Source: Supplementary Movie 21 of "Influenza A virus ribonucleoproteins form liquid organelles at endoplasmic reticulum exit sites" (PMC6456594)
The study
The authors film cultured human cells infected with influenza A virus (strain PR8) to examine the cytosolic inclusions in which viral ribonucleoproteins (vRNPs, the viral RNA segments with their bound proteins) accumulate, and test how they respond to various treatments.

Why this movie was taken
It belongs to a live-imaging pair comparing cells without drug and cells filmed immediately after adding brefeldin A (2 µg/mL), which blocks cargo shuttling between the Golgi and the ER. Which condition this file shows is not labelled; from the order of the movies it is probably the untreated control, but this is unsure. A549 cells were transfected with GFP-NP (tagged viral nucleoprotein, a vRNP marker) and co-infected with PR8 at an MOI of 5 for 10 h. Single greyscale panel; the signal is GFP-NP. The printed clock runs from 00:00 to 03:45 (min:s) over 48 frames, about 4.8 s apart. Scale bar 10 µm.

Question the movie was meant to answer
How do the number, size, brightness and position of GFP-NP structures behave over a few minutes in this condition?

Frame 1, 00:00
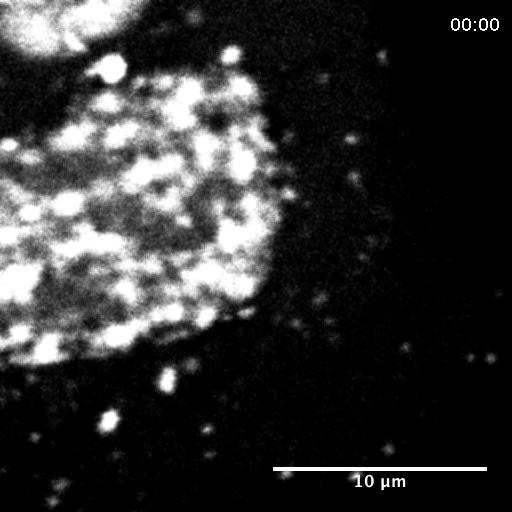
Influenza A copies its genome in the nucleus, where nucleoprotein (NP) coats each viral RNA segment to form a vRNP. Exported vRNPs bind Rab11 on recycling-endosome membranes and, as other work shows, collect in liquid-like cytosolic inclusions beside ER exit sites. These inclusions are thought to bring the eight segments together before budding at the plasma membrane. They may therefore depend on membrane traffic between ER and Golgi, which brefeldin A would disrupt. This file is probably the untreated half of that comparison.

At 10 h, the cell holds NP in two compartments. The large, sharply bounded body is most likely the nucleus, packed with GFP-NP in bright, partly merged patches around dimmer areas, some perhaps nucleoli; a second, probably neighbouring, nucleus is cut off by the field. Export has evidently begun, because discrete NP puncta lie in the cytosol: a few bright ones about 1 µm across near the nucleus, probably inclusions, and many smaller, dimmer ones farther out, perhaps small inclusions or vRNPs on transport vesicles. The largest has a short extension, which could be a smaller punctum touching it. GFP-NP also marks NP not assembled into vRNPs, and the nuclear signal is saturated, so the cytosolic puncta are the better readout. One frame cannot show whether they move or fuse.

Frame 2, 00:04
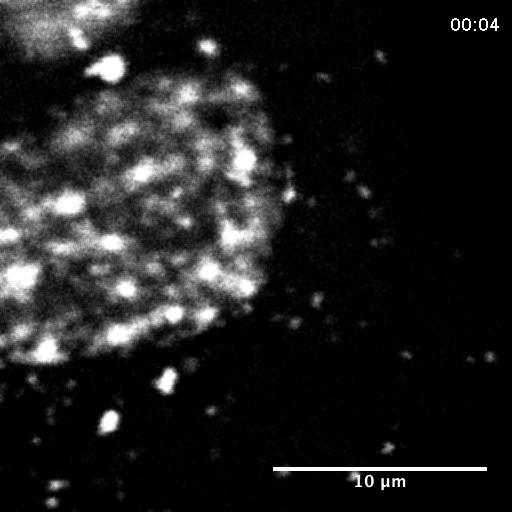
The cytosolic vRNP pool is a mix of parked and mobile structures. Three large probable inclusions beside the nucleus barely move in about 5 s, as if tethered or too large to be carried quickly. The largest keeps its side extension, so any smaller punctum there stays attached without visibly merging. By contrast, a bright punctum just outside the nucleus has apparently shifted about 1 µm toward the neighbouring nucleus, roughly 0.2 µm/s on average. Several dim peripheral puncta also change position, although a gap this long makes their identities uncertain. Rab11 vesicle transport could explain such steps, but two frames cannot separate it from random motion.

Nuclear NP dims by about 40% in both nuclei while its brightest foci stay in place. Mass export is unlikely this quickly with no matching cytosolic gain. Bleaching should dim the cytosolic puncta too, and as a group they hardly dim, so a small focus shift is more probable. No inclusion clearly fuses, splits or disappears.

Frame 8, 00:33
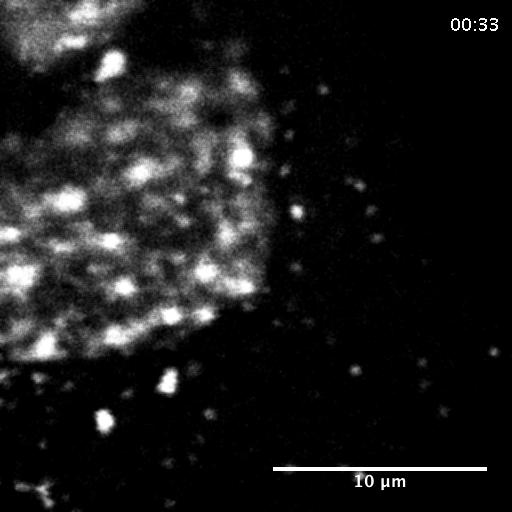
The vRNP inclusions are holding their places near the nucleus while remaining flexible, alongside a more mobile population. The two inclusions on the side of the nucleus away from its neighbour move only about 0.2 µm or less in 29 s. The largest also stays put, but its extension swings round to point at the nucleus, then partly back. That suits a deformable droplet or a small attached punctum moving over its surface; no clear fusion is visible.

The bright punctum at the nuclear edge creeps about 0.9 µm, briefly stretching, then rounding up. Farther out, near the field edge, neighbouring small puncta join, separate and end as a branched structure nearly 2 µm long. This may be vRNPs on tubular or clustered recycling membranes, or simply overlapping mobile vesicles.

The perinuclear punctum that stepped about 1 µm at the start creeps on a little, then fades by 00:24, leaving only a faint smudge; leaving the focal plane is likelier than dissolution. Nuclear NP in both nuclei now brightens and dims by about a fifth on alternate frames, a recording rhythm with no biological meaning. The larger drop at the start is not regained, so it was a separate, one-time change.

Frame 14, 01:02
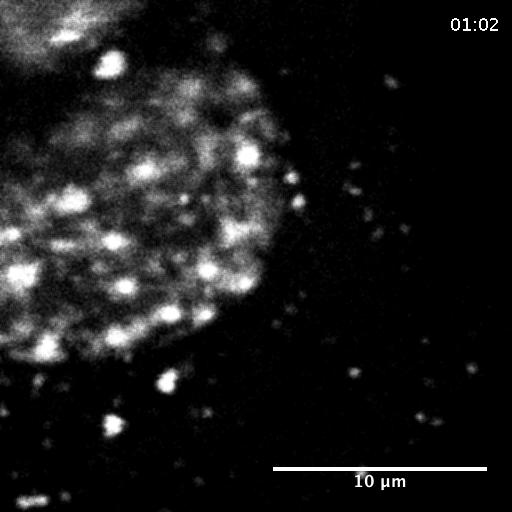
The large vRNP inclusions remain discrete, but they are not permanently parked. The one farthest from the nucleus creeps about 0.4 µm in 29 s while its neighbour barely moves, so this is local movement, perhaps of a loosely tethered droplet with its membranes. The largest inclusion becomes more compact as its extension draws in, consistent with liquid-like rounding or an attached punctum turning out of view.

The punctum at the nuclear edge creeps about 0.5 µm back along the rim. A dimmer punctum has been sitting about 1.8 µm from it. At 00:57 a newcomer shows up beside that dimmer one, over the nuclear rim, and by 01:02 a single punctum, more than twice as bright, lies there, about 1.2 µm from the first. The two small puncta have probably coalesced, though a body coming into focus would look similar; nothing shows it leaving the nucleus.

The branched structure splits into separate pieces, then becomes a rod about 1.5 µm long, favouring a dynamic cluster over one stable tubule. One peripheral punctum, if correctly followed, takes two steps of about 0.6 and 0.8 µm in the last 10 s toward a slower neighbour, suggesting vesicle transport.

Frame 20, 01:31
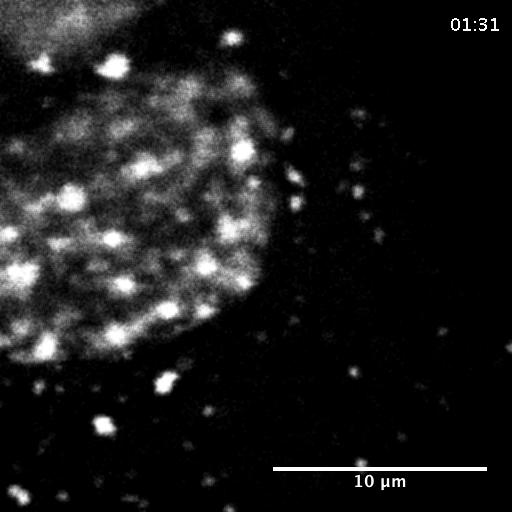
The vRNP structures keep their number of large inclusions while travelling, deforming and changing focus, with no clear fusion. One bright, elongated structure at the neighbouring nucleus's rim slides about 1.7 µm in its first 15 s (~0.1 µm/s), emerging into the gap between the nuclei. It rounds up, then stalls and becomes irregular. A body this large could not pass through nuclear pores, so it was probably a cytosolic inclusion lying over or under that nucleus, perhaps pulled with its membranes along the cytoskeleton.

A faint perinuclear smudge brightens sharply between 01:12 and 01:21. If it is the punctum that faded by 00:24, that supports loss of focus over dissolution.

The inclusion farthest from the nucleus steadily creeps another 0.4 µm; its neighbour stays put. The two puncta at the nuclear edge remain about 1.2 µm apart, so proximity alone has not made them coalesce. The rod bends and shortens into two touching lobes, again resembling a dynamic cluster.

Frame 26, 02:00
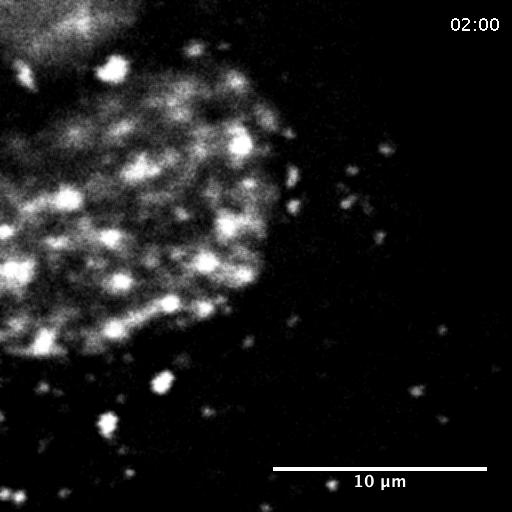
Two modes of vRNP behaviour now separate clearly: small vRNP puncta travel in bursts, while large inclusions stay discrete. One peripheral punctum, if correctly followed, jumps about 1.3 µm between 01:36 and 01:40, pauses, jumps another 1.5 µm or so by 01:50, then pauses again. Both steps lead away from the nucleus (at least 0.3 µm/s). This supports motor-driven transport, probably on Rab11 vesicles, over random motion alone.

The brightest inclusion stays near its place. Both on the side away from the neighbouring nucleus move 0.2 µm or less, including the one that was creeping, although it reshapes. The irregular structure between the nuclei resumes sliding, about 1 µm, and stretches out.

A perinuclear punctum vanishes by 01:36. A similar one appears nearby at 01:45 and travels nearly 3 µm along the nuclear edge, slowing; it may be a different punctum.

The two-lobed rod resolves into separate puncta about 0.7 µm apart, reinforcing the cluster interpretation. The pair at the nuclear edge remains unfused.

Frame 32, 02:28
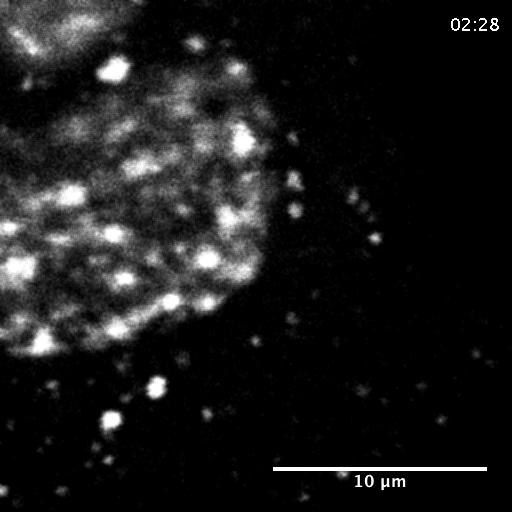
The vRNP inclusions keep their identity while being shifted locally, and the structure between the nuclei shows how flexible one can be. It draws out a thin tail and then reverses, sliding about 1.5 µm back over the neighbouring nucleus by 02:28, as a streak nearly 2 µm long. Returning the way it came fits a cytosolic body above or below that nucleus, probably pulled with its membranes along the cytoskeleton. A dim punctum remains in the gap, possibly pinched from the tail, though one coming into focus would look the same.

The largest inclusion stays put. The two on the far side of the nucleus close their spacing from about 3.2 to 2.6 µm, still short of contact. The outermost one carries a small punctum at its outer face from 02:04 to 02:14; at 02:19 little is left there and a similar punctum lies about 1 µm away. It could have been shed or could have docked briefly and left: a punctum already lay close by at 02:00.

The two lobes of the former rod rejoin near the field edge from 02:04 to 02:14, then slip out of view. A different cluster, beyond the pair at the nuclear edge, ends as a row of puncta about 2 µm long, perhaps vesicles sharing a track.

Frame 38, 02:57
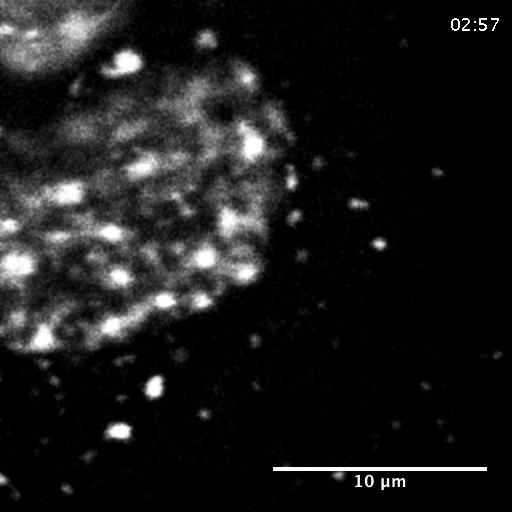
The vRNP inclusions remain separate, but even the largest can shift. It moves about 0.6 µm along the gap between the nuclei and again draws out a side extension, so its earlier compaction was reversible: a deforming droplet or a small attached punctum would both fit. NP foci in the adjacent part of the nucleus shift about 0.3–0.4 µm along the same line but slightly away from the gap, while the far part of that nucleus hardly moves. Nuclear turning could therefore account for only part of the inclusion's shift.

On the opposite side, the outermost inclusion holds until about 02:43, then creeps nearly 0.8 µm and elongates. It passes sideways rather than closing on its neighbour; their spacing stays about 2.6 µm.

The streak over the neighbouring nucleus is lost by 02:43, leaving a few puncta there, so it probably broke up or went out of focus. In the row beyond the nuclear-edge pair, two members draw into a short two-lobed rod, while a dim punctum seems to pass it in two steps of about 2 µm each (0.4 µm/s). If that is one particle, it supports motor transport. The nuclear-edge pair separates slightly.

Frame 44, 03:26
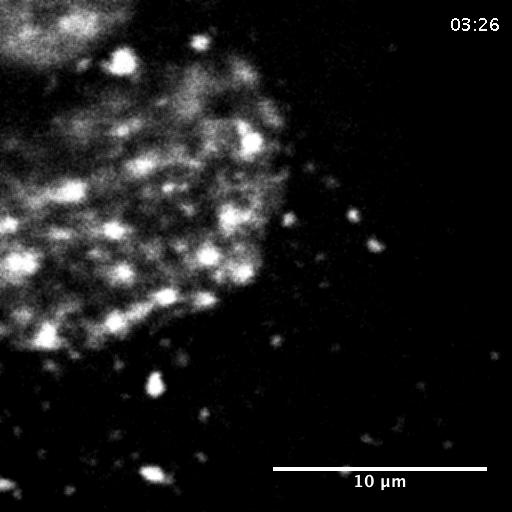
The vRNP system shows that a large inclusion can switch from parked to carried. The outermost inclusion moves only about 0.2 µm to 03:02, then runs away from the nucleus, covering about 1.2 µm between 03:07 and 03:12 (~0.25 µm/s) with a thin tip extended ahead of it. It slows, briefly slips back, then takes another step of about 1 µm roughly parallel to the nuclear edge, for a net shift of about 2.5 µm. Its long axis follows these steps, so it is probably pulled with attached membranes along the cytoskeleton. At least one dim punctum stays where it had just been, possibly a shed fragment or one it had been hiding. Its neighbour stays put, and their spacing widens from about 2.6 to 4.2 µm; this movement is local, not a shift of the whole cell.

The largest inclusion draws its extension in again without travelling. The two-lobed peripheral rod becomes one compact punctum by 03:16–03:21 without losing NP signal, so its lobes have probably coalesced, though overlap remains possible. One of the nuclear-edge pair is lost against the nuclear rim. Large inclusions still show no fusion or clear dispersal.

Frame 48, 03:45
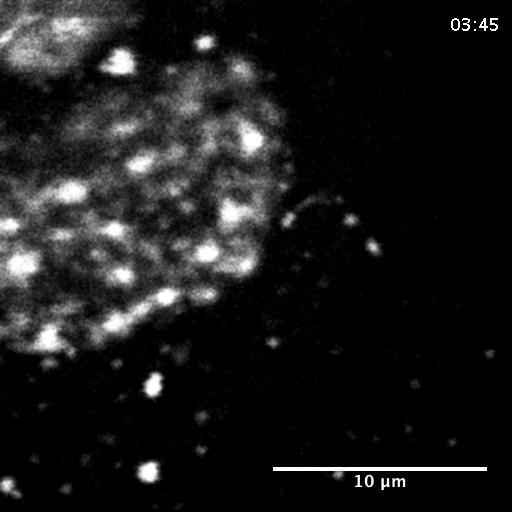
The vRNP system ends the movie as it began, with discrete large inclusions and mobile small carriers. The outermost inclusion stops travelling, moving only about 0.2 µm, and its elongated body turns compact by 03:36 and nearly round by 03:45. Rounding within seconds of the pull ending fits a liquid-like droplet relaxing under surface tension, although a body turning end-on would look similar. Its neighbour stays put about 4.1 µm away.

Small vRNP bodies change shape faster still. Beyond the punctum at the nuclear edge, only two dim puncta lie at 03:36, a bright two-lobed cluster about 1 µm long at 03:40, and a thin curved strand nearly 3 µm long at 03:45, running from the nuclear-edge punctum to a dim one farther out. The cluster may have been drawn out into an NP-bearing membrane tubule, or a fast carrier may have smeared during acquisition. The peripheral punctum formed from the rod stays single, which favours coalescence. Thin streaks also reappear over the neighbouring nucleus.

A small punctum beside the largest inclusion is lost after 03:31, while the inclusion's side extension persists; docking is possible but not seen. Over the whole movie, large inclusions move and reshape without clear fusion or dispersal. This alone does not settle whether brefeldin A is present.

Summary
Influenza A copies its genome in the nucleus. Exported vRNPs ride on Rab11 membranes and, as other work shows, collect in liquid-like inclusions near ER exit sites (PMC10695400). In this cell, NP fills the nucleus throughout, and cytosolic NP takes two forms. Three large probable inclusions stay discrete beside the nucleus, while small puncta pause and jump; one apparently took two steps of about 1.3–1.5 µm away from the nucleus (01:36–01:50), suggesting motor transport on vesicles. Intermittent vRNP movement along microtubules is known from other cells (PMC3120830). Large bodies mostly stay local but can be pulled. An elongated structure slid out from the neighbouring nucleus's rim (01:02–02:00), reversed by 02:28 and was lost by 02:43. The outermost inclusion stayed nearly parked, then shifted about 2.5 µm between 02:57 and 03:26 and was nearly round by 03:45. The largest repeatedly extended and retracted a side projection, so it is either deformable or carries an attached punctum. Neither fusion nor dispersal of a large inclusion was clear, but small puncta probably coalesced twice: at the nuclear edge by 01:02, and in a two-lobed rod that became one punctum by 03:16–03:21.

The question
Partly answered. Three large inclusions can be matched from 00:00 to 03:45, each about 1–1.5 µm across without obvious growth or shrinkage. They stay bright, but saturation hides changes in their NP content. The largest inclusion and the nearer of the far-side pair end only about 0.6–0.7 µm from where they began, whereas the outermost ends about 3 µm away (compare 02:57 with 03:45). Small puncta appear, vanish and travel throughout, so their number is uncertain in a single focal plane. The movie therefore shows stable large inclusions and mobile small ones over minutes. The same laboratory reports that brefeldin A dissolves these inclusions (PMC10154025), and in the sister film (Movie 22) NP structures become dim strands after about 05:00. Intact inclusions here therefore favour the untreated condition. This is not proof: the sister film also keeps bright inclusions to about 03:30, its focus and field shift, and neither file is labelled.

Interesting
The outermost inclusion elongated while moving (02:57–03:26), with a thin tip ahead of it at 03:12, then rounded within about 20 s of stopping. It may be a droplet stretched by motor forces on attached membranes. I am fairly sure of the movement, less sure of liquid relaxation, because a body turning end-on looks similar. A dim punctum stayed where the inclusion had been, perhaps a shed fragment. Fast volumetric imaging with Rab11 and microtubule labels, plus acute nocodazole, would test this.

A bright two-lobed cluster at 03:40 gave way to a curved strand nearly 3 µm long beside the nucleus at 03:45. It may be a vRNP-bearing recycling tubule drawn from the cluster, but one frame makes this weak evidence, and a fast carrier could smear similarly. Sub-second imaging with Rab11 and correlative electron microscopy would distinguish them.

Nuclear NP foci kept their arrangement while most shifted about 0.3–1 µm toward the neighbouring nucleus, unequally across the nucleus. The foci are probably anchored to chromatin or another nuclear scaffold while the nucleus drifts and turns slightly. The pattern is clear, the anchoring is a guess; FRAP and co-labelling of chromatin and viral polymerase would test it.

